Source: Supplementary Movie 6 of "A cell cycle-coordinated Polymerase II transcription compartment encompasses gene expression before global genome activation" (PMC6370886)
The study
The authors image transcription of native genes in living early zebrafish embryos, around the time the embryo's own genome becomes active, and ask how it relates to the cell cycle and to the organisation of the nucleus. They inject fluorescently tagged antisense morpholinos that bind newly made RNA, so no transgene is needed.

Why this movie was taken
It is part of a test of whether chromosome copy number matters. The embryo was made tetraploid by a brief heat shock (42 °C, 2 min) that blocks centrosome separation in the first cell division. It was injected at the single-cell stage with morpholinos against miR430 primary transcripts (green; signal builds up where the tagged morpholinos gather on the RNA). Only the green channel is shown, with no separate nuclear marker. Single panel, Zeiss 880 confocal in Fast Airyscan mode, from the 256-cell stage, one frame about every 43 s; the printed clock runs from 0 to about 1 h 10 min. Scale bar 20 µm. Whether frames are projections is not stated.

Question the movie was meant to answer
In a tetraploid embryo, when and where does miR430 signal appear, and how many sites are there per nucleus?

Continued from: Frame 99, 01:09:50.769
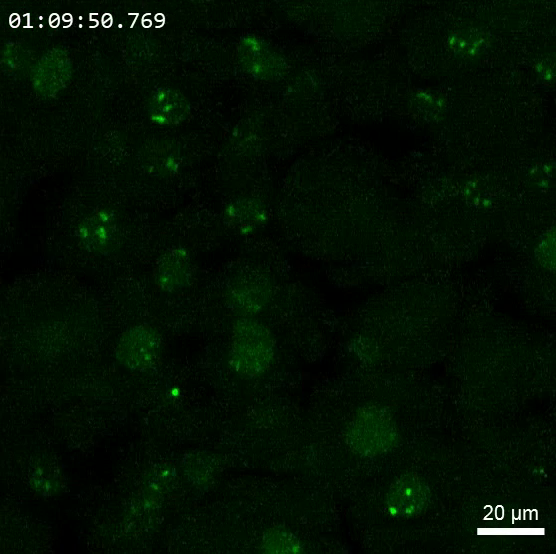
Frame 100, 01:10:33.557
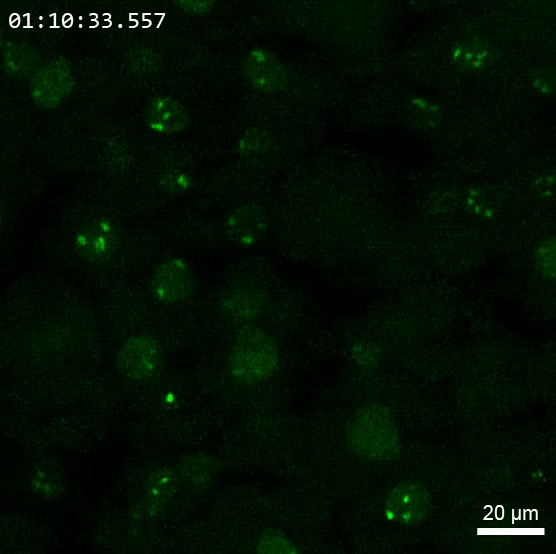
The miR430 cycle continues with only small changes over this single 43 s step, mostly in nuclei nearing the end of interphase. In the nucleus between the left-hand and central ones, the last dots blur into an evenly filled halo, and the central nucleus loses most of its remaining edge specks, supporting RNA dispersal inside an intact nucleus. The nucleus just above the central one fades further, possibly toward envelope breakdown.

The four-site nucleus dims at both side foci while its lower, merged focus stays bright. About 11 min after switching on, it may be starting to release RNA copy by copy, but the cells shift a few micrometres, so focus drift could do the same. Its left neighbour keeps two edge foci in a clearer halo.

The merged three-focus group at left and the restarted four-focus nucleus toward the right hold steady. Overall, nuclei repeatedly resolve up to four sites, consistent with all four copies being able to fire, with lower counts probably reflecting merging, focus or cycle stage.

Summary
Early zebrafish blastomeres switch on miR430 in each interphase, and tagged morpholinos reveal RNA gathering at its gene sites. In the first wave, foci appear by about 1.5 min and grow through 7 min. Nuclei then lose their haloes, from about 8 min in the leading cell, probably at envelope breakdown. The foci compact, split, scatter and mostly fade by 21 to 22 min. New nuclei restart the gene from 22:48, and others in a staggered third wave from 46:19. Mitotic entry begins again at about 32:46 and spreads between cells over roughly 14 min, so synchrony declines. From about 42 min, some nuclei behave differently: foci dissolve while signal fills the halo, which then disappears. By the end, nuclei just starting, accumulating and dispersing RNA sit side by side. Because no nuclear or chromosome marker is shown, the cycle stages are inferred from haloes and foci. In a histone-labelled diploid embryo from the same study, foci sit on the chromatin in interphase and many lie beside it in mitosis, so the scattered mitotic dots here are best read as released RNA, not separating gene copies.

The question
The movie largely answers it. Signal appears soon after each inferred mitosis, at discrete sites inside nuclear haloes, often near the rim. Many nuclei resolve up to four sites, as expected if all four chromosome copies fire; 07:07, 31:21, 58:26 and 1:03:25 show this best, and four compact foci enter mitosis at about 12:06 and 38:29. In a rough count, 59 of 80 views of nuclei show three or more foci, against 14 of 189 in a diploid embryo from the same study, where one or two is usual; the same nuclei recur in these counts, and stage and imaging differ. Other nuclei here show two or three, at least sometimes because sites merge, as at 1:09:50. Focus, late activation or silent copies could explain the rest. Ploidy is not confirmed within the movie, and merged or split sites can change counts, so four sites do not prove four independently active copies.

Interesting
First, some later nuclei appear to release RNA before envelope breakdown (42:03, 57:43, 1:07:42), whereas early cells carried compact foci into mitosis. In several, the rest of the nucleus brightens as the foci fade, which focus drift would not produce. Longer interphases may allow earlier shut-off and release. I am moderately confident; unbound morpholino also enters nuclei, since a different morpholino gives similar haloes in another movie of the study. Volumetric imaging with nuclear and RNA polymerase II markers, a control morpholino and acute transcription inhibition would test this.

Second, sites within one nucleus seem to lose RNA unevenly, leaving one bright focus beside dimmer ones in the central nucleus (about 1:05:34). Copies may stop or release RNA independently. Confidence is low because of focus; tracking every locus in 3D with a DNA-locus label would help.

Third, one cell gathered about eight foci into a shared row (9:58 to 12:06), then two clusters. It may be binucleate or of higher ploidy after heat shock. Confidence is moderate for the abnormal number, low for the cause; histone and membrane markers with chromosome 4 FISH could distinguish these.

